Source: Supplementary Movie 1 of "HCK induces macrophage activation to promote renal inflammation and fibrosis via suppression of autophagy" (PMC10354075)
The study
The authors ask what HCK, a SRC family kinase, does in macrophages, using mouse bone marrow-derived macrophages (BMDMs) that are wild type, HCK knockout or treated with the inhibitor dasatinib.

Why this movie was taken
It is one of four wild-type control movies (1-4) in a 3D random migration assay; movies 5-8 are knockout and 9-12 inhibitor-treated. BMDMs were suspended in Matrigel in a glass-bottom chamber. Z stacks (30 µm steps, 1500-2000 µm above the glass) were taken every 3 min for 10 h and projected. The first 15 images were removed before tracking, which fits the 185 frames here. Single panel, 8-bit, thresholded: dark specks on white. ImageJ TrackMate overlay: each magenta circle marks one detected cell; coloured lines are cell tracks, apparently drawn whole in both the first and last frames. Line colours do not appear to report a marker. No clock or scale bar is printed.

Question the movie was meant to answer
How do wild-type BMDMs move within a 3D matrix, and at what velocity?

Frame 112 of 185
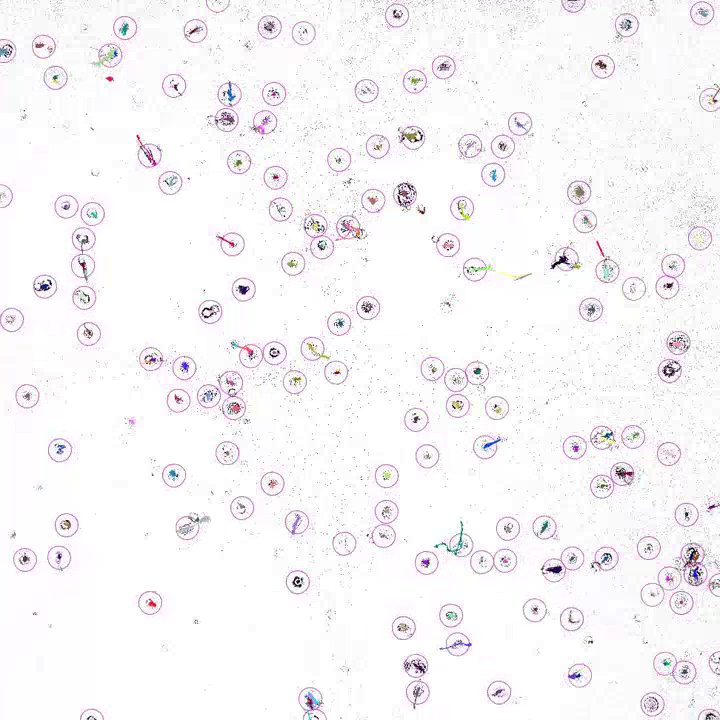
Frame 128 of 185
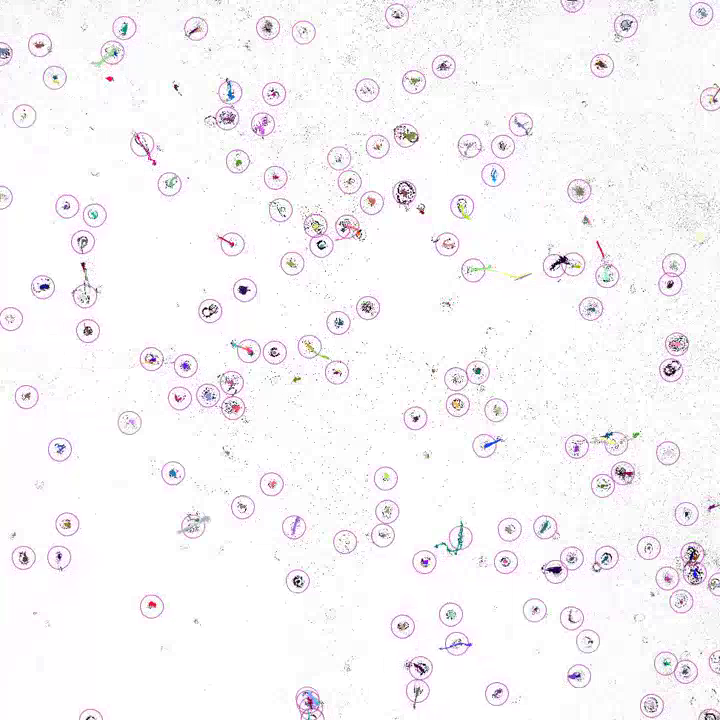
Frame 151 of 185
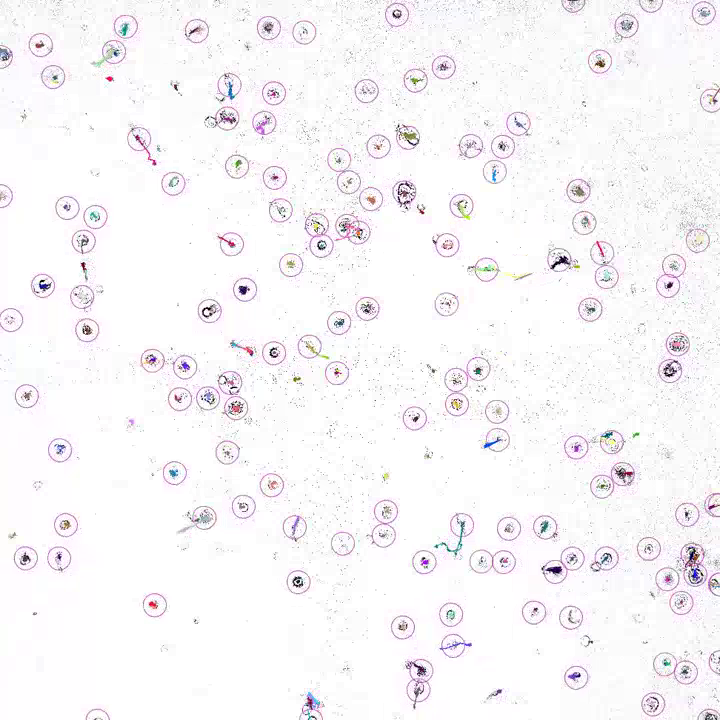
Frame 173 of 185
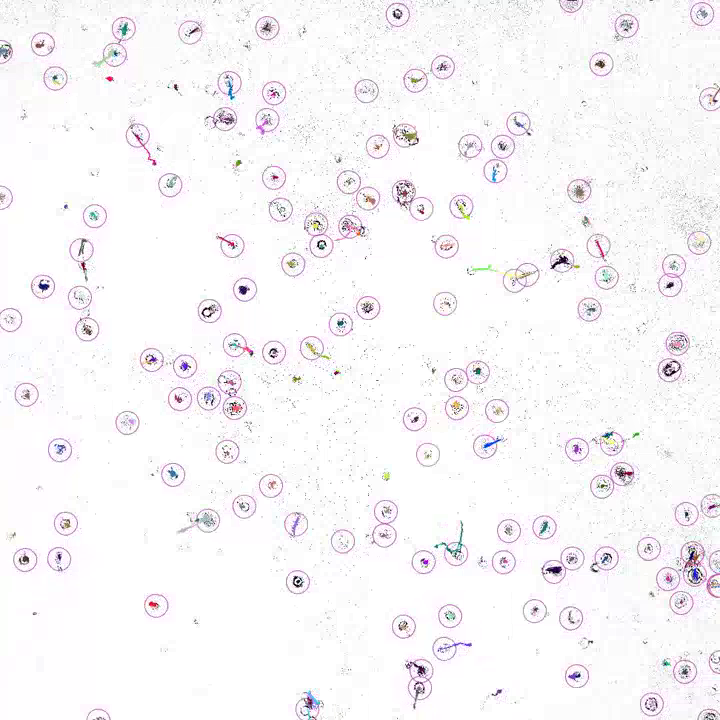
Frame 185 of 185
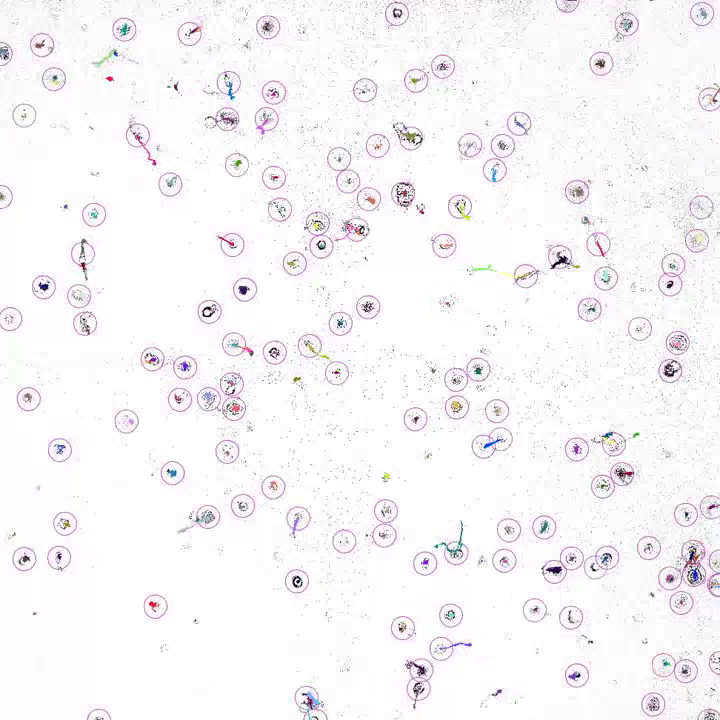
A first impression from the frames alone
A cell turns, climbs one arm, then returns quickly to its own bend and parks there. Seen: the climb takes hours, but most of a circle width is recovered in about 12 minutes, and the cell then stays near the bend. Inference: an outward trip much slower than the return suggests either that the cell opens a path slowly and reuses it easily, or that the front loses grip and elastic tension recoils the body to a surviving rear anchor. Faint material already at the bend means detection could also have jumped to a second body.

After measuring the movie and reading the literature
Macrophage creeps out, then rushes back
In one film of mouse macrophages in a gel, a cell took about two hours to creep out along an arm, hung near the tip, then ran most of the way back in about a quarter of an hour; why the way back is quicker was not tested.

Two things come first. The cause of the fast return could not be tested: there is no matrix, nuclear or front-rear label. The one available test of path reuse was not significant (26 cells, p = 0.15).

The event itself is real. The wild-type macrophage leaves its bend near frame 106, climbs about 30 px in 114 minutes, and tops out at frame 144. It slides back slowly for 36 minutes, then covers most of a circle width in 12 minutes and stays near the bend for the last 66. The fast phase is about five times its mean outward speed. If the printed circle is the stated 40 µm object, the climb was about 0.5 µm/min and the fast return about 2.4, close to the paper's wild-type mean of 2.469. The slowness of the advance is therefore as notable as the speed of return.

The tracker did not jump between two bodies. Cell material empties from the tip, fills the middle of the arm and reaches the bend frame by frame. Drift is negligible. Something faint remains at the bend during the trip, though nothing was there in focus early on. It may be a rear remnant, debris or altered matrix.

Of the reader's two mechanisms, recoil after the front lets go fits less well in this cell. The body departs first while ink stays at the tip, and the return starts slowly. That suggests a reversal of polarity, with the old front as a tail. A contractile pull toward the bend remains possible, since a thin tether could lie beneath the drawn track.

Do reversing cells in general return faster? A modest bias exists: 33 of 54 cells, 17 slower, 4 equal (Wilcoxon p = 0.009; 0.015 without this cell). It is uneven. With every event counted it weakens to 50 v 35 (sign test p = 0.13), and wild-type movies 2 and 3 and dasatinib movie 9 show no excess. Clean examples by eye come from wild-type movie 4 and knockout movie 5, three cells chosen for their asymmetry. No claim about HCK follows.

The paper plots one velocity per cell and reports no reversals. Macrophage path making is established, as are reversals at the edge of visited ground on flat patterns. I found no printed out-versus-back comparison for macrophages in gel, but the search covered open papers and mostly abstracts. Next: label matrix and nucleus, and compare first and second passage of the same segment.

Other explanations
(1) Recoil or active contraction toward a rear anchor at the bend, about 25%. For: faint material stays at the bend throughout, the cell ends there, and off-line ink appears in mid-arm from frame 148 before the fast phase, as a rear extension might give. A thin tether could hide under the drawn track. Against simple recoil after the front lets go: the old front stays until after the body has moved, the return starts slowly and then accelerates, and no off-line ink lies in mid-arm at frames 142-147. Contraction cannot be told from crawling at 3 min sampling.
(2) Chance burst of motility or local gel differences, with no role for the earlier path, about 20%. For: the path-reuse test is not significant and the bias is absent in WT2, WT3 and dasatinib movie 9.
(3) Identity swap with a second body at the bend, about 3%. Against: material passes through mid-arm, and nothing was at the bend at frames 1-40. A direct jump (about 55 µm) would exceed the 30 µm linking limit (scale inferred).
(4) Drift or focus change, about 2%. Against: median drift is small. Z movement is lost in the projection, so a slow outward leg could partly be movement in depth.
Tests needed but not possible from these files: labelled matrix for a remaining channel, beads for recoil, nuclear and front-rear markers, faster sampling.

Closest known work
Nearest opened: PMC8257581 (passages read). Single MDCK cells leave footprints on patterned surfaces, run inside visited ground, reverse at its edge, and move faster on conditioned substrate. Same: return over visited ground, facilitation. Differs: epithelial cells, flat pattern, tested footprint. What is left as new: a measured slow-out, fast-back excursion of macrophages in 3D Matrigel, without a shown cause.
PMC4594015 (passages read): review; macrophages in dense matrix use proteases and create paths, and this mode is reduced in Hck-/- cells. Differs: no out-versus-back speeds in the passages read.
PMC6627020 (passages read): HT1080 cells alternate slow pore negotiation with fast nuclear recoil. Differs: the fast step is forward.
PMC4848558 (passages read): monocytes, Rho in tail retraction and dense collagen; no out-versus-back comparison in the passages read.
PMC6863396 (abstract only): tension-controlled rear retraction in 3D matrix.
PMC7153896 (abstract only): quasi-periodic reversals on microlanes.

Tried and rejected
A first ring detector based on magenta colour missed many frames because the rings are greyed; replaced by a ring-contrast detector checked on frames 1 and 160. A faint trail left on the arm after the return was rejected as a tunnel: it holds constant values over many frames (549, 529, 463), as compression residue would, while the bend material flickers. Six other reversals were viewed besides the target: 3 clean (WT4 87, KO5 29, KO5 7), 1 plausible (WT3 114), 2 not usable (WT1 24 lies next to another cell; WT1 114 is a smear near a second circle). Taking those two out would leave 31 v 17, by arithmetic only. The first excursion test counted both axes and several peaks per cell, so it was redone with one event per cell. Most automatic events were not inspected, and the tests were chosen after seeing the cell, without correction for several tests.

